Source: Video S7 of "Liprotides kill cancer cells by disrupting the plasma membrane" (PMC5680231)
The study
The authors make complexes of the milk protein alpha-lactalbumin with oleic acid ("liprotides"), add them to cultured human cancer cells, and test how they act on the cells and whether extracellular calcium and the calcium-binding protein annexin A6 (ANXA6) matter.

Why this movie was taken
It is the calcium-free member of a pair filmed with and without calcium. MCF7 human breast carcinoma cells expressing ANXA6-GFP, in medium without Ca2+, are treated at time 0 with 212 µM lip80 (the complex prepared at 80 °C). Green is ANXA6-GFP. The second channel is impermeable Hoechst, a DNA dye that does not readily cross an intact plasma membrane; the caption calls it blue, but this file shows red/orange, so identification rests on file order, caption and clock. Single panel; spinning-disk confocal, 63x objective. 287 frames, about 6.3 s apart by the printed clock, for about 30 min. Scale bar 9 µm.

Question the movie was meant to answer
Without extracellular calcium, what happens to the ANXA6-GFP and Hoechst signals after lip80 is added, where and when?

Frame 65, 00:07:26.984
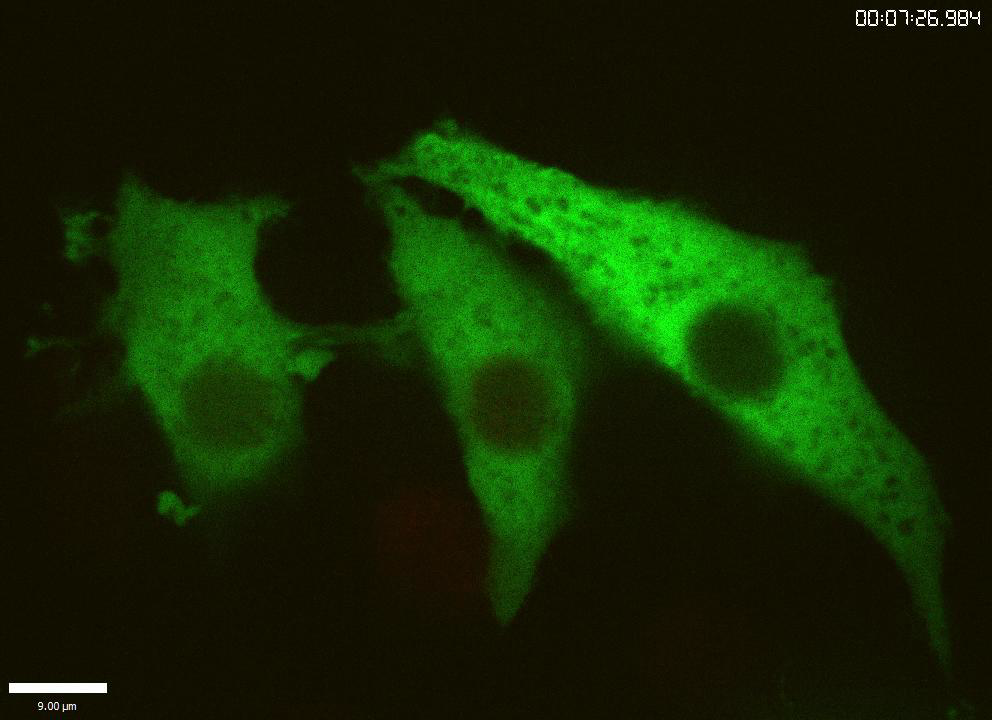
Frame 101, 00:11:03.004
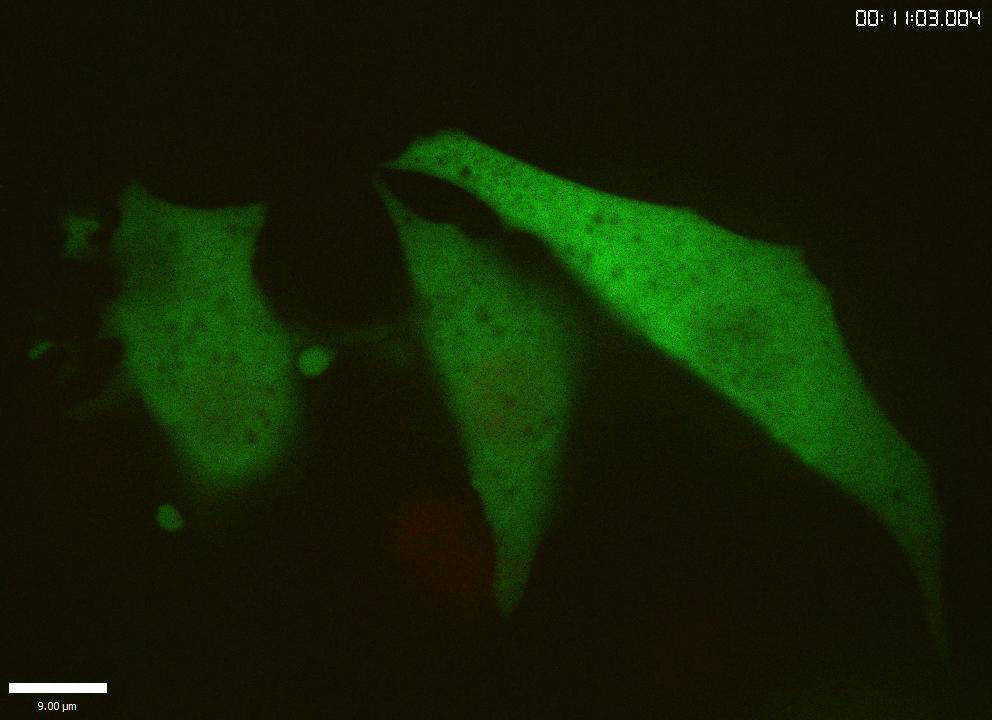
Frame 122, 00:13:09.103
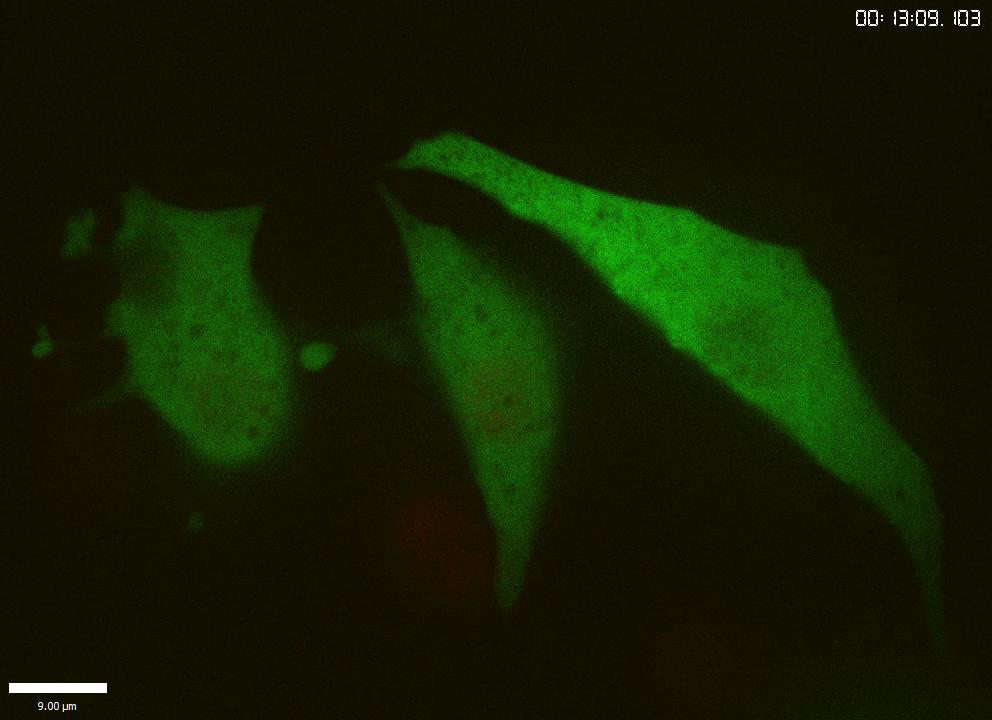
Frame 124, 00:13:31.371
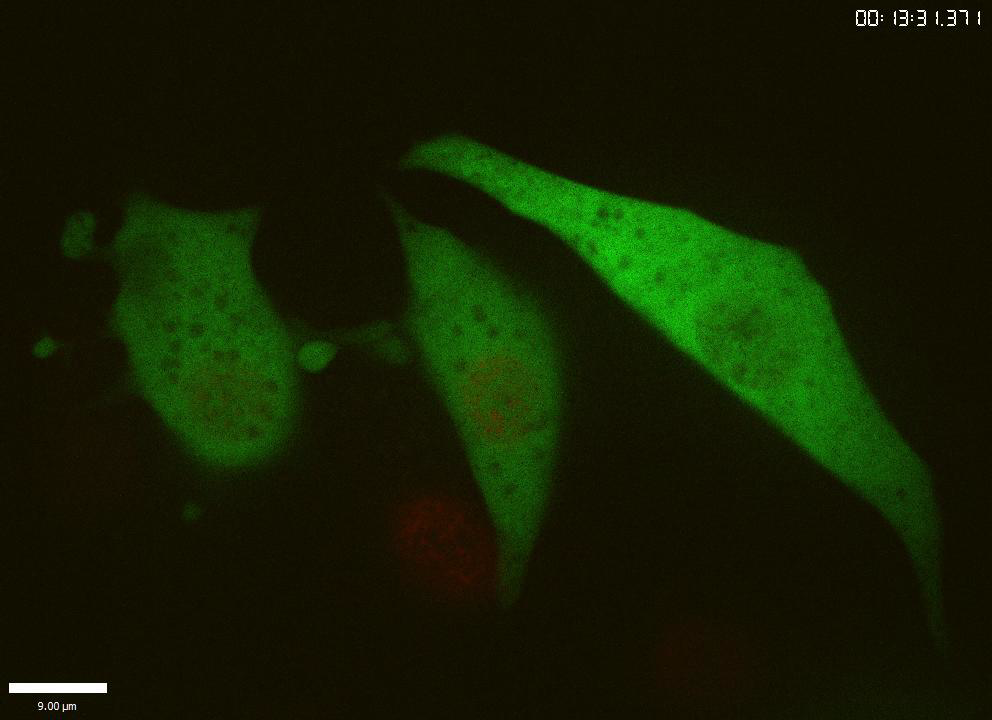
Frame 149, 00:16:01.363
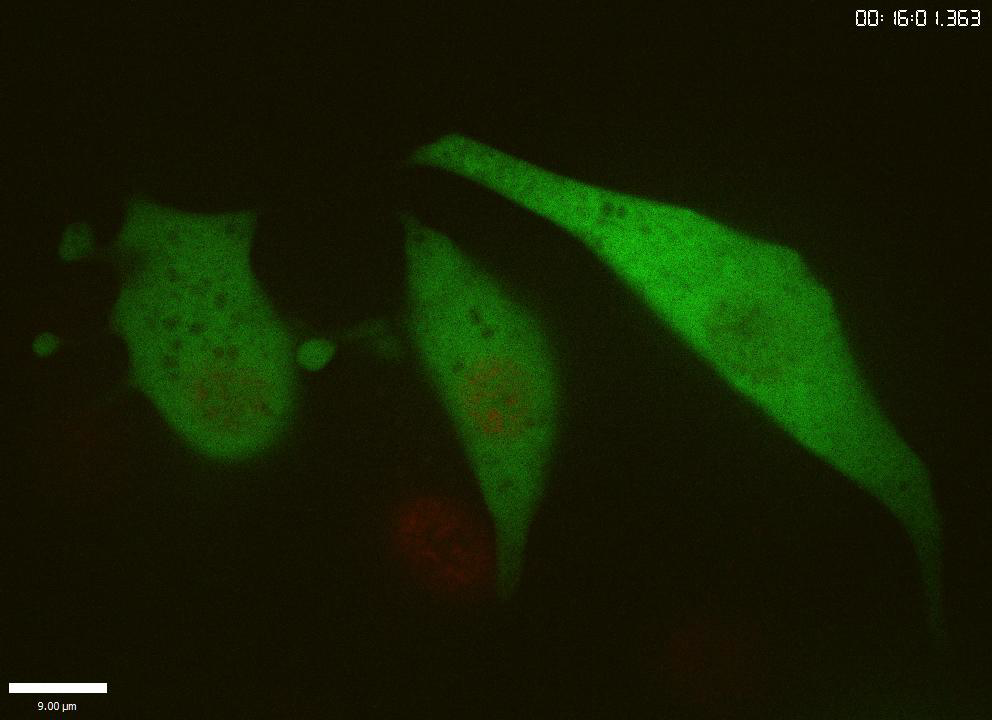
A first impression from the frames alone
ANXA6-GFP may enter the nuclei one cell at a time, minutes before the plasma membrane ruptures. Seen: through 7:26 all three nuclei are dark, sharply outlined holes in the annexin signal. At 7:33 the brightest cell's nucleus is already much paler inside roughly the same outline, while the middle and left nuclei in the same frame are still dark. They fade by about 8:10 and 8:40. My notes blamed focus. However, when focus is reset at 13:31 and chromatin grain is sharp in the middle nucleus, the dark-hole contrast does not return: by eye the middle and left nuclei hold nearly as much annexin signal as cytosol, and the brightest cell's nucleus is only slightly dimmer. Earlier refocusing (5:46) did restore strong exclusion. Known: a protein of roughly 100 kDa is normally held back by nuclear pores. Inference: the nuclear permeability barrier (envelope or pores) may fail about 8 to 13 minutes before the plasma membrane. This would put an internal membrane system among the early targets of liprotide or oleic acid. Drift through the nuclear caps remains the main alternative.

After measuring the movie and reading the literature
Nuclei let in a large protein before lysis
In all six brightly labelled cancer cells filmed after treatment with a milk protein–oleic acid complex, a large fluorescent protein kept out of the nucleus flooded into it within about 6 to 40 seconds; in the three cells later seen to lose the protein, this came 9 to 14 minutes earlier.

Before all else: the tests that would prove cause are missing. There are no untreated ANXA6-GFP cells, z-stacks, inert tracers or envelope markers in these files.

What is seen is firm. In the calcium-free movie, ANXA6-GFP (about 100 kDa) enters the nucleus in 3 of 3 cells, one at a time. The right cell's nuclear/cytosolic ratio goes 0.29, 0.56, 0.78 in consecutive frames from 7:27 while the other two nuclei stay dark; they half-fill at about 7:57 and 8:21. In the calcium movie 3 of 3 bright cells do the same at about 6:10, 9:50 and 10:05. Two dim cells also fill, one cleanly, one with a rising surround that weakens it.

Focus is not the cause. Position shifts are at most 0.2 pixel and cytosolic vacuole texture correlates equally before, during and after each step in both movies. Total signal does not rise; it drifts down by several per cent. After the 13:31 refocus exclusion does not return.

Some measurements cut against the first reader. Nuclei were not strongly dark throughout: before the 5:46 refocus the middle and left ratios were 0.76-0.91, and in S6 starting ratios are close to the final plateau. The visible dark phase is partly a matter of optical plane or cell shape. The argument rests on the abrupt step, not on start versus end.

In S7 the cells lost cytosolic protein 9-14 minutes after entry, 3 of 3. In S6 none of the three bright cells lost it wholesale; two moved annexin to the plasma membrane 14-20 minutes after entry, the third not by the end. So external calcium is not required, and a large calcium rise at entry is unlikely (inference). 'Before the plasma membrane fails' applies to protein only: weak Hoechst is in some nuclei, or rising, before entry.

The best reading is failure of the nuclear size barrier. Tear versus leaky pores, and direct liprotide action versus a general consequence of dying, are untested; uniform filling at 6-second sampling shows no entry site. Regulated import, GFP cleavage and light damage remain minor possibilities.

The source paper discusses only the plasma membrane; Fig 5c,d print before and after frames without comment. The nearest paper I opened, PMC11938384, shows a related peptide-oleate complex entering nuclei by 10 minutes with ER collapse and inner-nuclear-membrane deformation. Early leakiness to a 104 kDa reporter is known in apoptosis (PMC7184752). What remains new is the per-cell, seconds-scale entry of a bystander protein under a liprotide: a new case of a known kind, limited to these MCF7 cells and this dose.

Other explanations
1. Focus drift through nuclear caps: ~3%. For: focus does alter the ratio (right 0.51 to 0.31 across the f48-50 refocus), and early low-contrast nuclei show plane dependence. Against: one nucleus fills in 6-12 s beside still-dark ones; texture and position unchanged through the step in both movies; no return after refocus.
2. Regulated nuclear import: ~8%. For: some annexins can be nuclear (established knowledge). Against: seconds-scale step, stops near equality, no external Ca2+ needed.
3. Proteolysis releasing a small GFP fragment: ~7%. Against: abrupt step; not directly excluded.
4. General dying-cell pore leakiness (ATP loss, early apoptosis/oncosis) rather than specific liprotide/oleate action: not separable; about 50:50 within the main reading.
5. Phototoxicity or overexpression: ~5-10%; no untreated control. Two dim cells also fill and brightness does not set the order in S6.
6. Display rescaling/splices: rejected; dim frames (49, 64, 123) affect all cells and ratios run through them.

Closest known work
Nearest opened: PMC11938384 (keyword passages, not whole). Alpha1-oleate, a HAMLET-family peptide-oleate complex: in A549 and other cells the complex itself is inside nuclei by 10 min, WGA pore block does not stop it, the ER collapses round the nucleus, and the inner nuclear membrane and lamin deform into invaginations. Same: oleate complex, ~10 min scale, nuclear membranes involved, before gross loss of the cell. Differs: it follows the complex, not a bystander cytosolic protein; the passages read report no step-like loss of the size barrier and say model-membrane data do not suggest leakage or pores. 
PMC7184752 (opened by keyword): review; early caspase-independent nuclear leakiness in apoptosis, entry of a 104 kDa reporter, Bax-dependent nuclear ruptures. Same kind of event, different trigger. 
PMC6294780 (opened by keyword): pyroptosis; nuclear rounding coincides with lysis, no prior protein entry in passages read. 
PMC10120019, PMC4642337: seen only as search results, not opened. 
LEFT AS NEW: for a liprotide, a seconds-scale entry of a large cytosolic protein into nuclei, timed per cell (6 of 6 bright cells), independent of external Ca2+, and ahead of protein loss (3 of 3 in S7).

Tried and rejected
Focus/drift (registration, vacuole texture, refocus frames) tested in both movies: does not explain the step. Entry site or diffusion gradient: not resolved. Pre-entry nuclear swelling: outlines too noisy. Brightness as predictor of order: true in S7 (3 cells), false in S6. Entry order as predictor of later events: matches lysis order in S7, but in S6 the top cell entered last of three and showed membrane annexin first. S3-S5 as controls: unusable. First mask set discarded. Ten searches made (checks are nine; no tenth was run, so nine).

